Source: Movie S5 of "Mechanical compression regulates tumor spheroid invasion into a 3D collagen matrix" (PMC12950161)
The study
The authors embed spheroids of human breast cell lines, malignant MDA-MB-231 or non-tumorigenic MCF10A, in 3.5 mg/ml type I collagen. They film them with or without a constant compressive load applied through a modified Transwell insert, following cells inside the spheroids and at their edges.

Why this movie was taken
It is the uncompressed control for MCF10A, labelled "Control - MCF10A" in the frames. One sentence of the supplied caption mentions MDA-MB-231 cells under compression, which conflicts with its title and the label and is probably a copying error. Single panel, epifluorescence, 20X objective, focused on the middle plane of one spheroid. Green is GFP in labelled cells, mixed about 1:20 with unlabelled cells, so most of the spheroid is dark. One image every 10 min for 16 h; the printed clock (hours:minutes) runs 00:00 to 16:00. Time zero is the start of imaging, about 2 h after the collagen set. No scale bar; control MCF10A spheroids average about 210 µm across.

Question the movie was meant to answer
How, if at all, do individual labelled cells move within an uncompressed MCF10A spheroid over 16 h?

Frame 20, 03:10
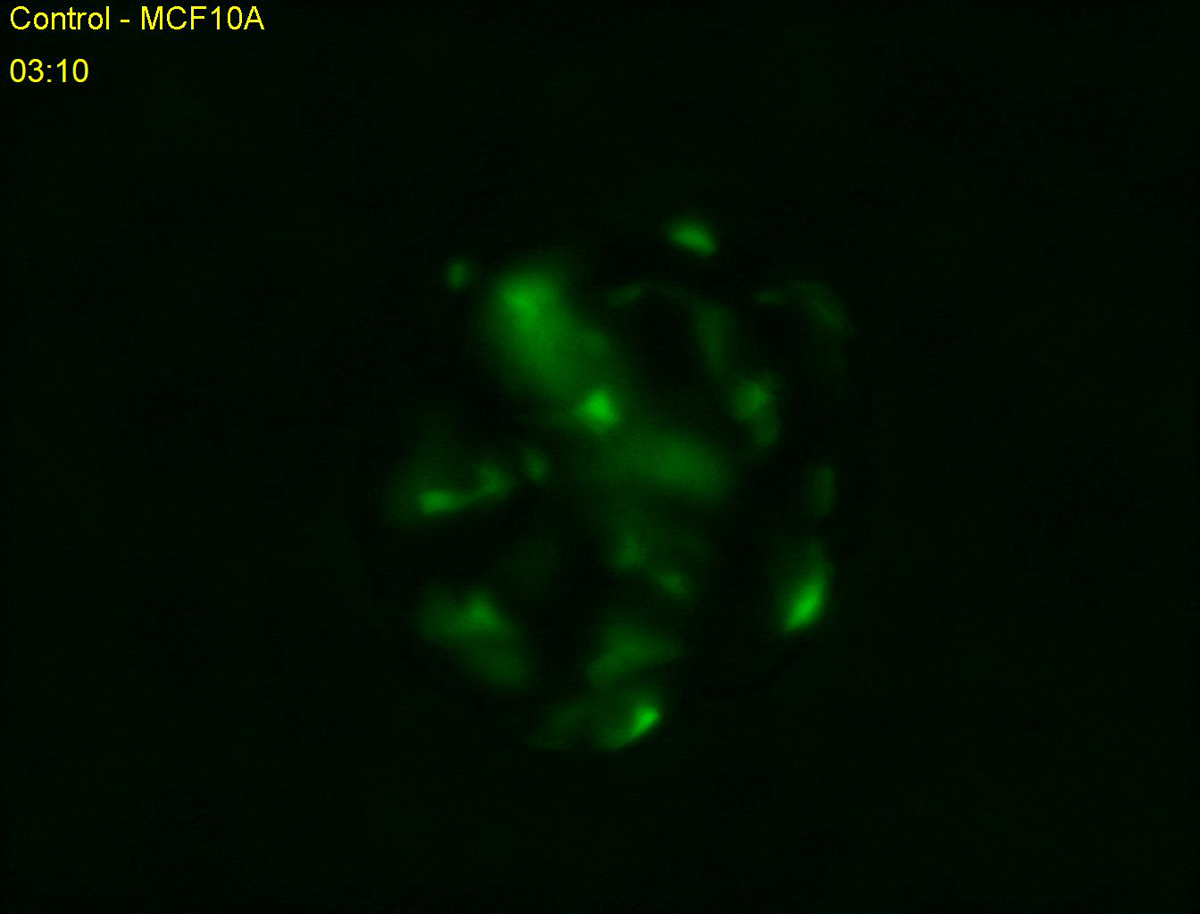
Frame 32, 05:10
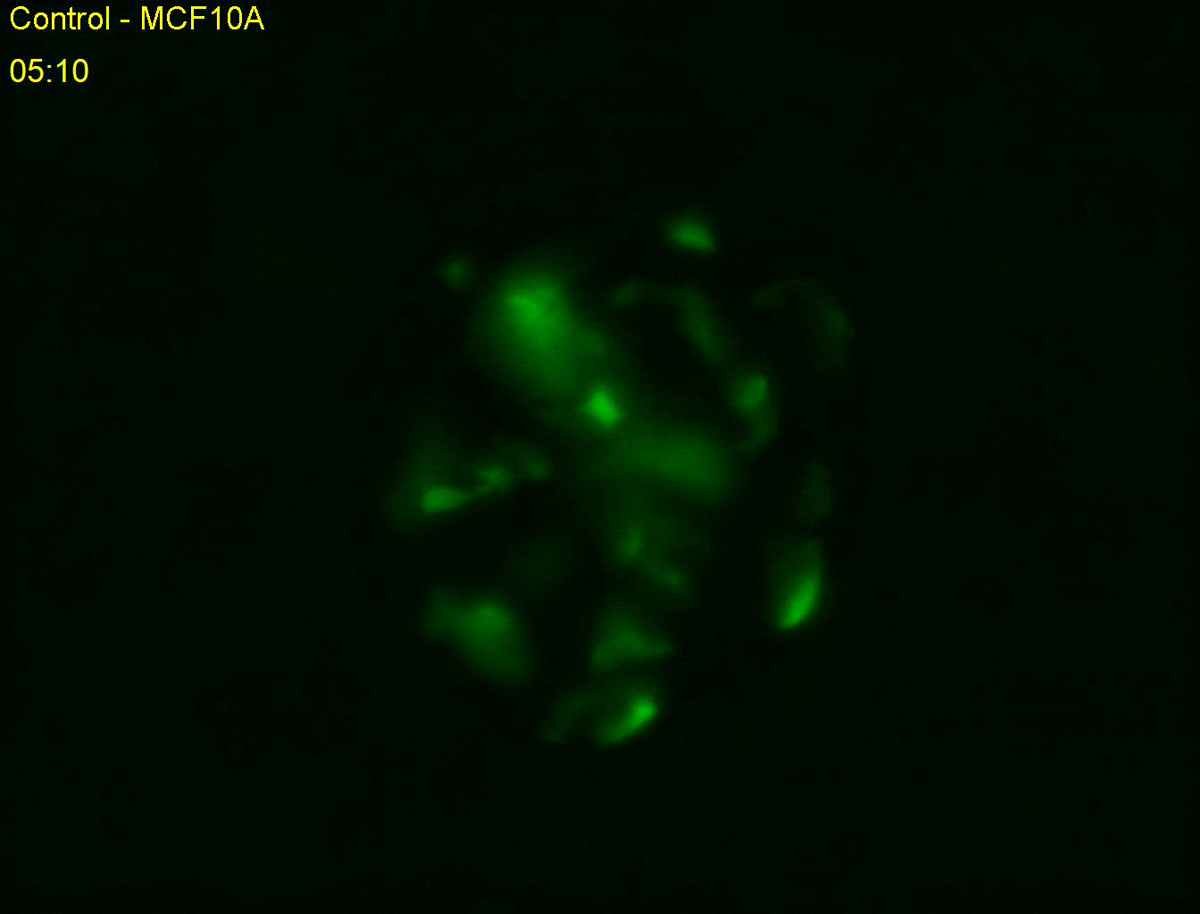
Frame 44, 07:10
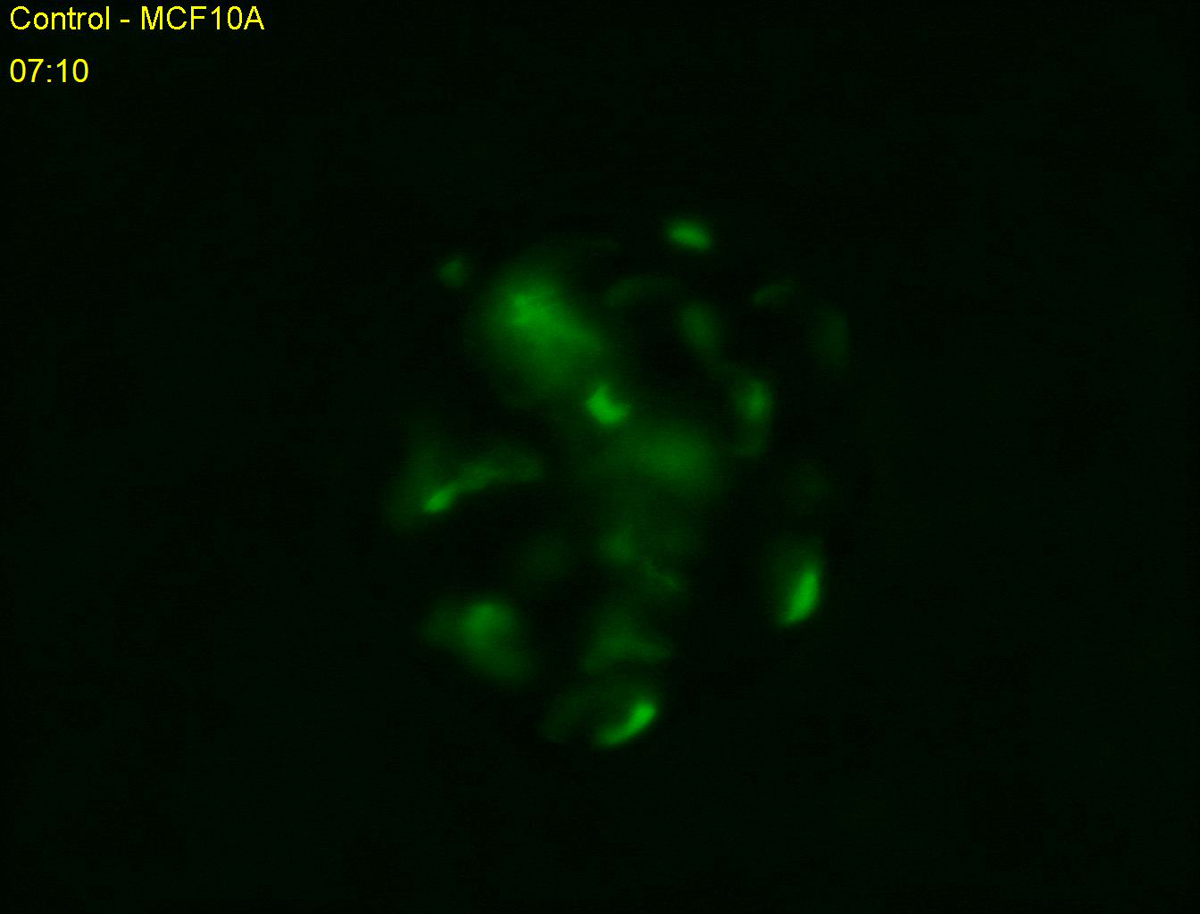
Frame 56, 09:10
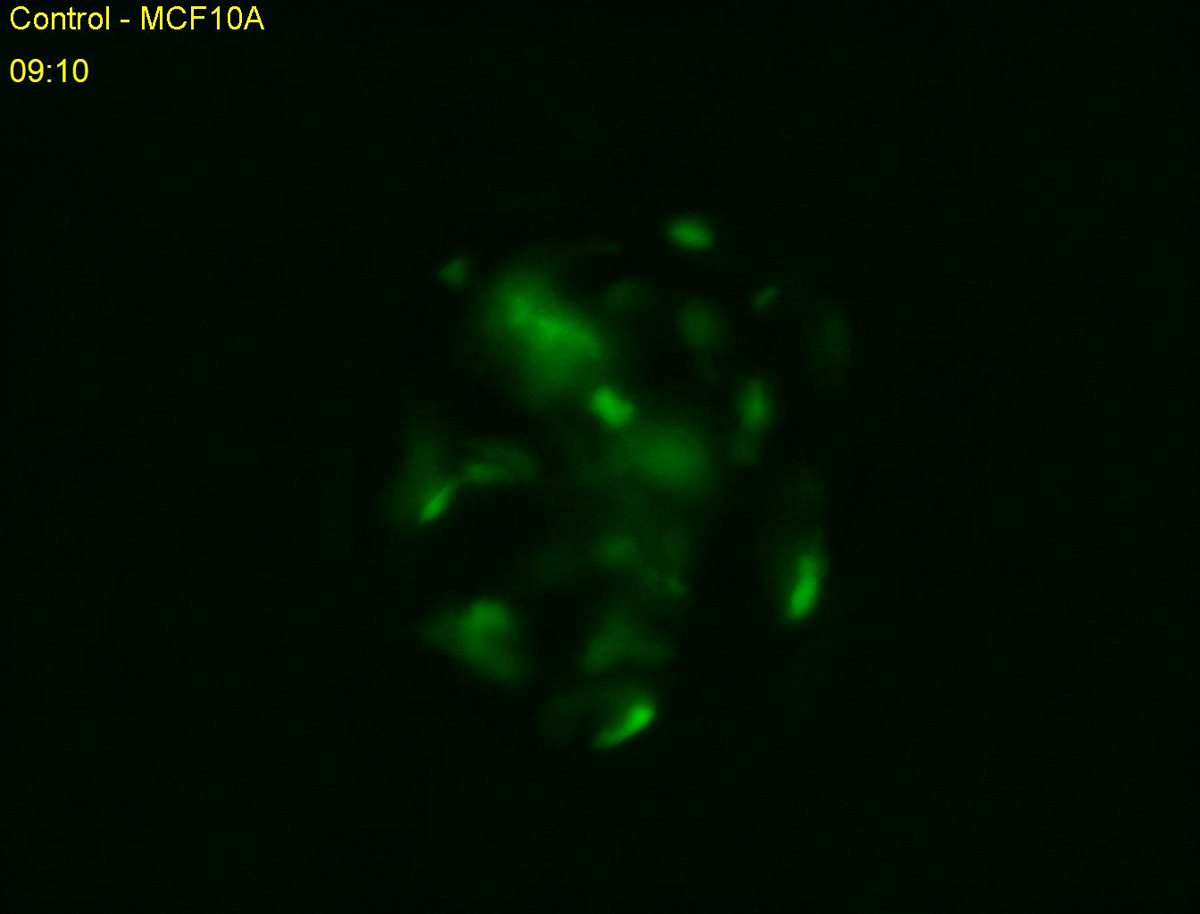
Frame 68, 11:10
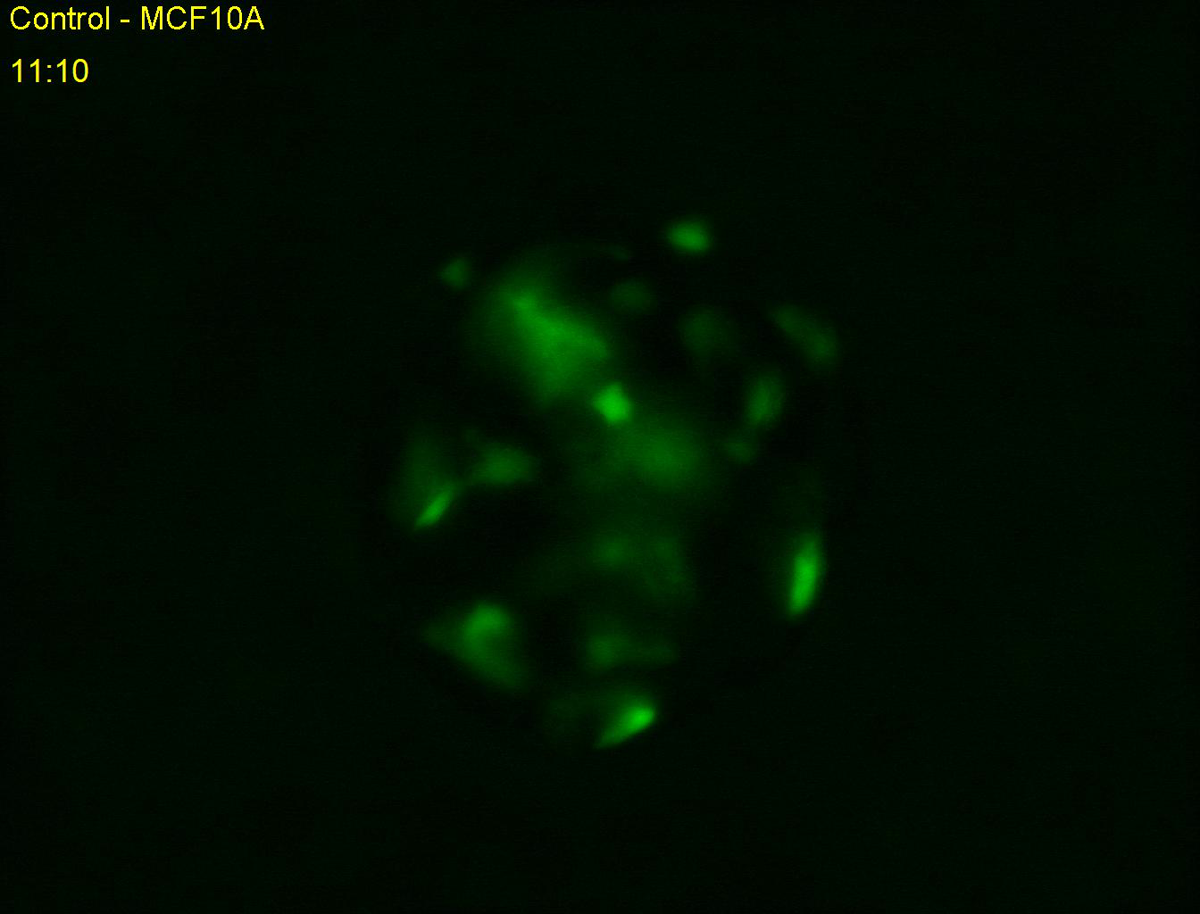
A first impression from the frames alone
An interior cell curls round its labelled neighbour, apparently leading with a hooked process. Seen: the fainter partner starts on the outer side of its brighter neighbour. Between about 03:10 and 05:50 its faint end becomes a hook curving inward round the neighbour. By about 09:30 the compact faint body lies where the hook pointed. It ends on the inner side, roughly 20 µm from its start by the estimated scale, while the brighter cell shifts much less. Inference: one cell may extend a process along a neighbour's surface and then move its body into that path, a stepwise neighbour exchange in an otherwise cohesive tissue. The notes give the net displacement but not the hook that precedes it. Two cells at different depths fading in and out could look the same.

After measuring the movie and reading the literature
Faint cell swings past neighbour behind leading process
In one unsqueezed clump of normal breast cells, one faint glowing cell swings part-way past its brighter neighbour, pauses while a short inward process appears, and over the next hours its body moves into the place the process reached before parting from the neighbour.

This is one pair of labelled cells in one spheroid. What drives the movement, and whether unlabelled neighbours change places, cannot be tested: there is one focal plane, no membrane marker, and about 19 in 20 cells are dark.

The pair itself is real. A faint body lies below and outside a brighter one, inside the upper right margin, and is visible in all 97 frames. Over 16 h it travels 18 µm while the bright one travels 4 µm (scale). Seen from the bright cell it swings from 41° on the outer side to 33° on the inner side, and ends at 23°. Seven other landmarks turn by 8° or less about the same point, so neither drift nor spheroid rotation explains it.

The swing comes in bursts. It runs at 15° per hour until about 02:20 and then stands still for two hours. During that pause the hook appears, near 02:50, pointing ahead of the body's centre. The swing then resumes, and by about 09:20 a compact body occupies the place the tip reached. That place brightens from background to 8-10 counts at 03:20-04:00, falls back to 3-4 at 05:20-06:00, and passes 20 from 08:40; a mirror spot stays below 2. Signal and area match at start and end, and edge sharpness stays steady, favouring one object in one focal range.

Several results go against the first reading. About a third of the swing precedes the hook. The same lead measure already gives 4-11° before the hook, against 16° after it. At 03:40-04:10 the tip is slightly better joined to a deep labelled mass than to the faint cell. The cell does not wrap its neighbour: the gap grows from 13 to 25 µm and the bright link is lost.

One cell lengthening inward with its body following is the best reading, at about 60%. Passive squeezing would look much the same. A tip belonging to the deep mass, a lobe separating from the bright cell, or tilt through focus remain possible.

No clear repeat was seen in 0 of 3 comparable movies, screened by eye only. The paper gives pooled tracks and edge protrusions, not this event. Mouse mammary organoids already show labelled cells protruding and migrating within a cohesive epithelium. This adds a single, well-timed example.

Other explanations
1. Passive: F is squeezed or dragged by unlabelled neighbours and the hook is its deformed end. Supported by about 25° of swing before the hook. Not excluded; about half of the one-cell reading.
2. Hook tip belongs to the deep labelled mass beside it. For: continuity at frames 23-26 and the fallback of tip signal at 33-37. Against: later continuity with F, and a compact final body of F's size. About 15%.
3. Depth change or tilt through focus. For: F's fitted peak falls 60 to 23 then recovers to 53. Against: steady edge sharpness (weak, because B lies in the same window) and an 18 µm lateral move. About 10%.
4. F is a lobe, fragment or sister of B. For: joined early, parted late; fitted width only about 8 x 11 µm. Against sisters: roughly twofold brightness difference, which depth could cause. About 12%.
5. Late body is a different cell: no second body in any 10 min frame. About 3%.
6. Drift, rotation, repeated frames: excluded.

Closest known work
PMC10112963 (opened at passages) is nearest: mosaic eGFP cells in mouse mammary organoids, confocal time-lapse every 10-15 min; cells are highly protrusive and migratory inside the epithelium without protruding into ECM, with protrusions in all directions in the organoid body, and intercalate between layers (citing Ewald 2008/2012, Huebner 2016, Neumann 2018, not opened). Same: process-bearing labelled mammary cells moving inside a cohesive tissue. Left as new: one example in a human MCF10A spheroid with tip-before-body timing past a single neighbour; a case, not a principle.
PMC12442610 (opened at passages): fluidised breast spheroids under RAB5A; collective rearrangement, not process-led.
PMC7217937 (abstract only): cell-on-cell migration with leading protrusions in salivary gland and tooth.
PMC12950161 (source, opened): population tracks. PMC10350096: its preprint (search result only).

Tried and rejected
Drift or whole-spheroid rotation (7 landmarks). Left-hand pair of the same movie: an elongated double body compacts to a round one, no hook round a neighbour. A compact cell near x 720, y 540 as source of the late body: fades by frame 14-20, far from the late site. S6 stacked pair: joined by a thread, no tip lead seen. S2 bright field: different spheroid. Tip-lead values for frames 81-97 discarded because the geodesic link to B is lost. Tip position in frames 20-26 is not safely assigned to F.

